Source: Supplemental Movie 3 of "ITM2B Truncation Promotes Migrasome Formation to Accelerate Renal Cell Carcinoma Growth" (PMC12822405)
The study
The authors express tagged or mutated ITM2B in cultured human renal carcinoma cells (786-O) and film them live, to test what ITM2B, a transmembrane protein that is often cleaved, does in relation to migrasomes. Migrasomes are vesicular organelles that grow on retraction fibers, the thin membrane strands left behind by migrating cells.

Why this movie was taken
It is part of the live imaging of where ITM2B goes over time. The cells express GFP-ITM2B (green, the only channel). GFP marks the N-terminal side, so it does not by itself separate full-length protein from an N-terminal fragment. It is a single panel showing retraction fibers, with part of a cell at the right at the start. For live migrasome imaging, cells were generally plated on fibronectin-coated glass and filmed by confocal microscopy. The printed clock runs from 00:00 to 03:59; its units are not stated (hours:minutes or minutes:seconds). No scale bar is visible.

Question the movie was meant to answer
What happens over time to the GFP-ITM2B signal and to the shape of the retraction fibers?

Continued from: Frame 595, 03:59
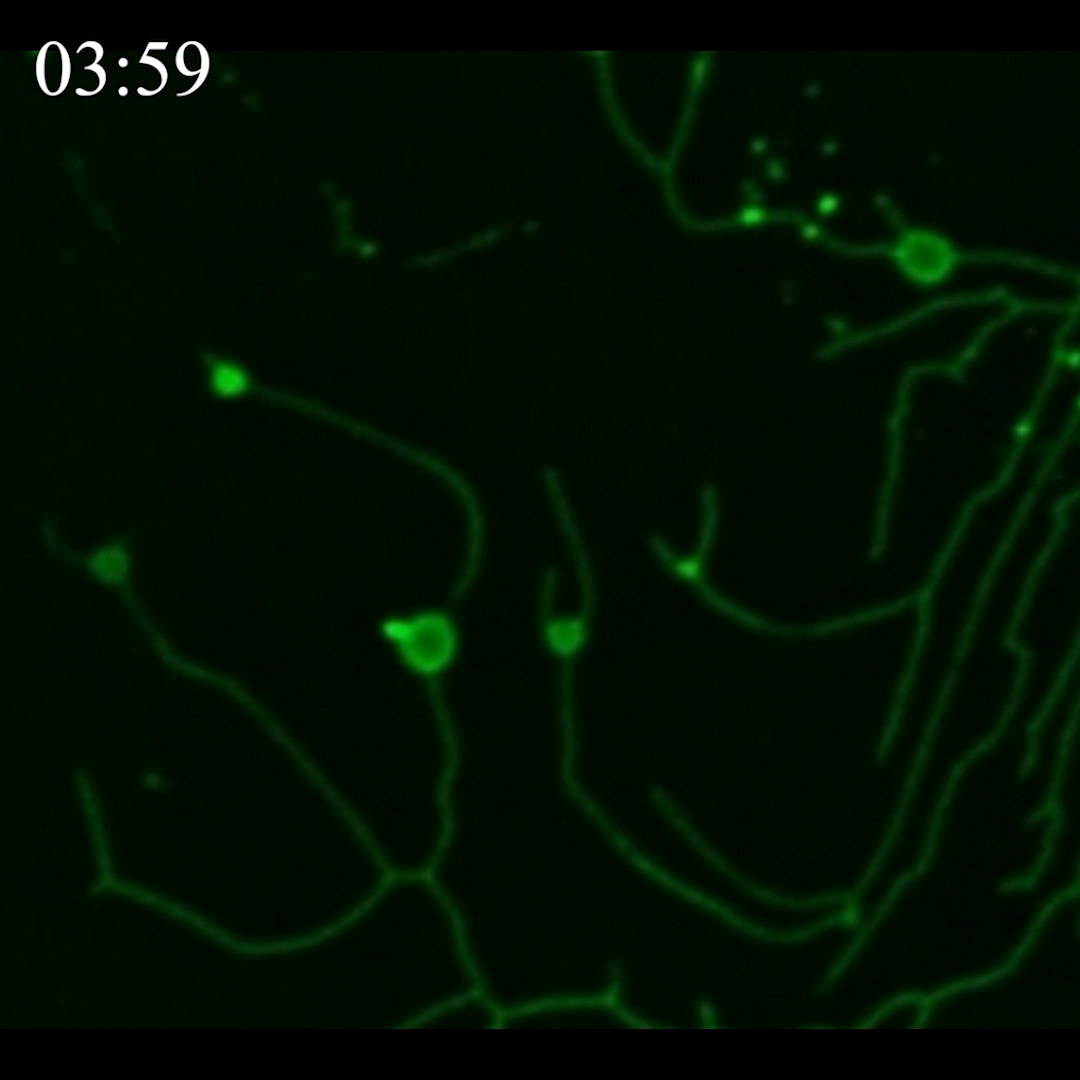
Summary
A 786-O cell pulls back while parts of its membrane stay held, probably by integrin adhesions, so it spins out branched tubes of plasma membrane that carry GFP-ITM2B. From 00:00 to about 00:31 its upper lobe becomes a fan and its lower flank becomes near-parallel fibers. It then leaves this view; a companion movie of the adjoining field shows the same cell still drawing fibers out until at least 02:00. Meanwhile kinks smooth, free arms shorten and some anchors let go. One junction in the older network swells first, while the cell is still retracting: it grows continuously from the first minutes of the clock, about doubles in width by 00:52, and by 01:12 is a round body with a dimmer center, near a plateau by about 02:40. The upstream fork brightens from about 00:26, before either arm retracts. The main fan junction widens from about 01:15, rounds by 01:50, and grows again from about 02:54, when the first body has stopped. The leftmost and middle forks form smaller bodies. Membrane and fluid probably enter from the joined tubes, but no flow is visible.

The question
The movie answers this partly. The shape change is clear: membrane spikes and sheets become thin fibers (00:00, 00:23), fibers smooth and shorten, and about five junctions become rounded, migrasome-like bodies (01:12, 02:48, 03:59). GFP-ITM2B goes from fairly even labelling of fibers to bright bodies, with a rim signal in the larger ones, while long fibers stay labelled, dimming by only about a fifth through bleaching, drainage or both. The movie does not show whether ITM2B is concentrated there beyond the added membrane, because there is no neutral membrane marker. Nor does it show that ITM2B causes swelling, separate full-length protein from its N-terminal fragment, or confirm migrasome identity with another marker.

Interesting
1. Bodies form at forks with free arms, while junctions between long fibers stay thin. In other cells migrasomes also form at fiber ends and branch points, where integrin foci come first [PMC10397319]. Retracting arms may supply membrane, but the first body and the upstream fork gained signal before their arms shortened, so arms may feed a swelling rather than start it. I am moderately sure of the pattern, which has exceptions, and unsure of the cause. Photobleaching or photoconverting one arm, or cutting it by laser, would test supply.

2. Early brightness does not predict swelling. At 00:00 the brightest knot of the older network is at the lower-left bend; it loses most of its excess signal between 00:14 and 00:23 and never swells, while a dimmer one becomes the first body. In other work, swellings form with little TSPAN4 and are then stabilized by its recruitment [PMC9950420], so commitment may need tetraspanins, specific lipids or adhesion. I am fairly sure of the difference. Imaging ITM2B with TSPAN4, integrin and a neutral membrane dye would test it.

3. Two neighboring junctions below the first body draw closer between 00:00 and 03:59, and a sharp bend beside them rounds. This suggests fluid tubes minimizing their length under tension, with junctions that can slide. I am fairly sure of the movement, less of the cause. A membrane-tension probe and adhesion imaging would test it.

